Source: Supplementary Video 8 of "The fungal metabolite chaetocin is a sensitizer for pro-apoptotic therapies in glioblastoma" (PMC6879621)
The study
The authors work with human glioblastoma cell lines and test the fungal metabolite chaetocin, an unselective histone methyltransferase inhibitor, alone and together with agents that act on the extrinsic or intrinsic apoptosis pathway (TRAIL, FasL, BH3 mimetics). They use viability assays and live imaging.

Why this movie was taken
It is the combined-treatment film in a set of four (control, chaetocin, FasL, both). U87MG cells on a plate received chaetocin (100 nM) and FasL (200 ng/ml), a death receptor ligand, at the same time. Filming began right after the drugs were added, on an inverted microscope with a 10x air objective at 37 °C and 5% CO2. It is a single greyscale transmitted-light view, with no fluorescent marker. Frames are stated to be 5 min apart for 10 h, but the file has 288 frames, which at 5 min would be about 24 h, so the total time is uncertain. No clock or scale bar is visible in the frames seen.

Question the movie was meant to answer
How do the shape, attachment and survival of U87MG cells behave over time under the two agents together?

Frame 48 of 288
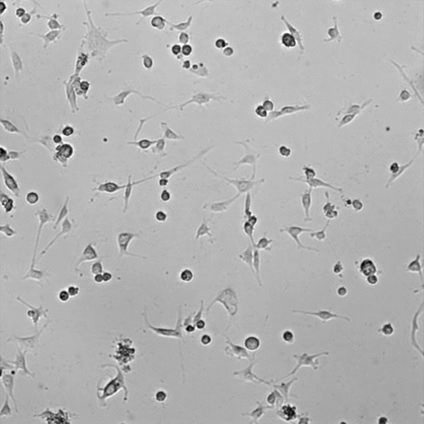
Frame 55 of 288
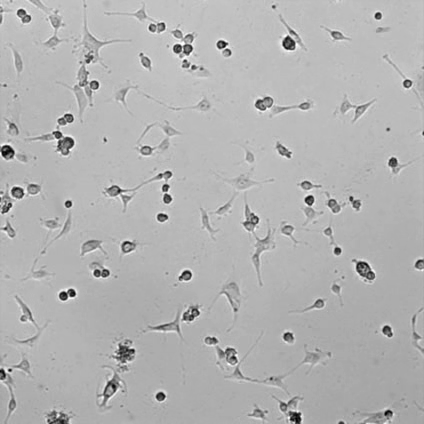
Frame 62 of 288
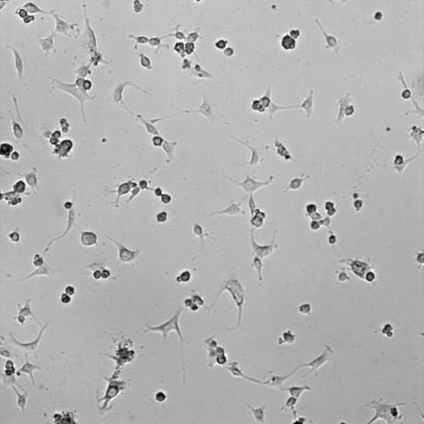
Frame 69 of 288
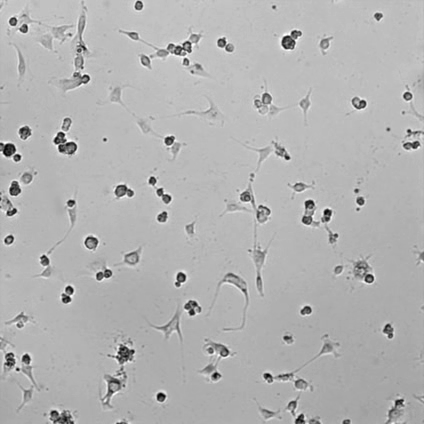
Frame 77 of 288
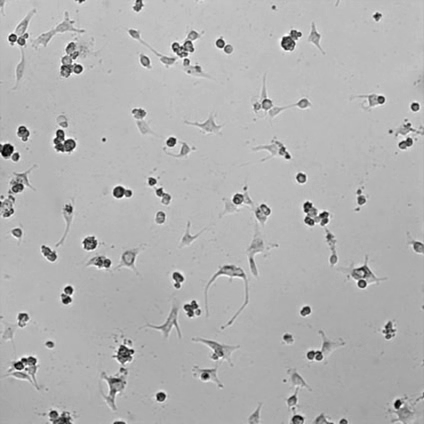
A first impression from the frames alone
A dark, granular, rounded body becomes a large spread cell, then one of the largest spheres in the field. At frames 42-55 this site holds a dark, lumpy contracted body. It is granular at 62, star-shaped with a dark centre at 66-77, and a long spindle at 83-91. By 99 it has become one of the largest spheres seen. This is the strongest candidate here for recovery from an apoptosis-like shape (anastasis). Its size could also reflect polyploidy, fusion, or engulfment of the granular neighbour. Recovery lasted roughly 30-40 frames before a second collapse, so FasL exposure may re-trigger a cell that escaped once.

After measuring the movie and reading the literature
A large cell rounds, spreads, then finally dies
One large glioblastoma cell under two death-inducing drugs pulled itself into a dark lump, spread out again, and collapsed for good about 40 frames later, but at least three untreated cells of the same line also rounded up and re-spread, so this need not be an escape from death.

What cannot be tested comes first: the film has no caspase, membrane or nuclear label, so the cause of the first contraction is unknown, and all that follows is one cell in one movie.

The sequence the first reader described is real. A large granular cell sits in the right-hand chain from the start. It pulls in its tails at frames 38-48, is a dark ovoid at about 47-55, sends out processes from 55, is star-shaped at 63-78, a spindle at 80-92, and collapses to a scalloped sphere by 96. The sphere breaks up and lifts off by 166. Area, at first including an attached small sphere, goes from 903 to about 690 px, up to 1171 and down to 505.

The granular neighbour was not swallowed or fused: it is a former chain cell that rounded at 28-33, keeps its outline, and floats away at 94-96. The cell was large before it contracted. No corpse is left behind to have hidden it, although that did happen in one FasL-only case I first took for a match.

Was the first contraction apoptosis? In the untreated control, 3 cells followed closely rounded and re-spread without dividing, and 1 FasL-only cell did so three times. They were picked from sheets as likely matches, so they show that it occurs, not how often. Chaetocin alone was judged from sheets only. Rounding and re-spreading alone therefore cannot count as rescue from death.

Some measurements go against this plain reading. Only 1 of the 3 control cells was as dark as the target (-107 against -102 to -110; the others -79 and -81), and all were smaller. Edge beads at 48-58 could be blebs. Ligand was present. I keep ordinary reversible rounding at about 65%, with anastasis, mitosis without division and an aborted death signal sharing most of the rest.

Recovery after caspase activation is known as anastasis, and a review I opened lists a glioma line, usually after washout of the inducer. What would be new is recovery under continuous ligand, and that is not shown.

The source paper gives counts and snapshots only. Its 8 h panel seems to include the terminal sphere, which fits 5 min per frame and about 24 h of film (inference).

Verdict: observation confirmed for one cell; anastasis cannot be told from ordinary rounding. Low interest. A caution remains: a rounded cell in a single frame is not always a dead one.

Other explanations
Anastasis (recovery after executioner caspase activation), about 14%. For: ligand present, body darker and larger than most control matches, possible blebs, later death. Against: 1 control cell shows the same sequence at the same darkness; no clear fragmentation at 47-55; ligand never removed. Untested.
Mitotic entry and exit without division, about 10%. For: large cell; source text reports more G2/M with chaetocin. Against: body ovoid and coarsely granular, about 8 frames, no furrow, only hours after drug. No nuclear label.
Death signal that stopped before caspase commitment, about 9%: same appearance as the leading reading.
Engulfment or fusion with the neighbour, about 1%: the neighbour keeps its outline and leaves at 94-96.
A separate spread cell beneath a dead body, about 1%: no granular body is left behind. This did happen in a FasL-only case.
Splice or drift artefact: no sign; focus not measured separately.

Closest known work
Nearest opened: PMC5655817, an anastasis Q&A. Same: a cancer cell shrinks, then regains shape; reported in HeLa and the H4 glioma line among others. Differs: there, caspase-3 activation and blebbing were shown and the inducer was washed out; here no caspase evidence, no washout, and untreated cells do likewise. Left as new: only one unlabelled example under continuous FasL plus chaetocin.
PMC6170572 (opened by keyword): anastasis review; says tracking is hard without a specific biomarker.
PMC6879621: source paper (by passage).
Not opened, abstract only: PMC5310529, PMC9166643, PMC12187405 (anastasis); PMC8070820 (TRAIL resistance in glioblastoma); PMC4423130, PMC10416804 (interchangeable rounded and elongated states in melanoma), the nearest leads for reversible rounding. No opened paper shows reversible rounding in untreated U87MG.

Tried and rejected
Automatic detection and tracking of dark round objects: tracks of 4 or more frames were main 166, control 94, chaetocin 51, FasL 95. They mix death, mitosis, clusters and reversible rounding, so no rate is claimed. Sheets were viewed for 42 main, 45 of 59 FasL, 48 of 60 control and all 33 chaetocin candidates. The target's 47-55 phase is not among the sheets, probably because the attached sphere makes a compound outline, so the detector is not a census.
A FasL-only candidate at (319,50) looked like the closest match in size but was rejected: the granular mass floats off at about 90 and a different spread cell is left.
Watershed separation of body and sphere failed. Checks failed or returned nothing. Chaetocin+TRAIL movie opened, not used. My first draft called the control matches 'as dark as' the target; that holds for 1 of 3 and has been narrowed. It also called the control movie's first match 'spread' at the outset; it was an ovoid with short processes.

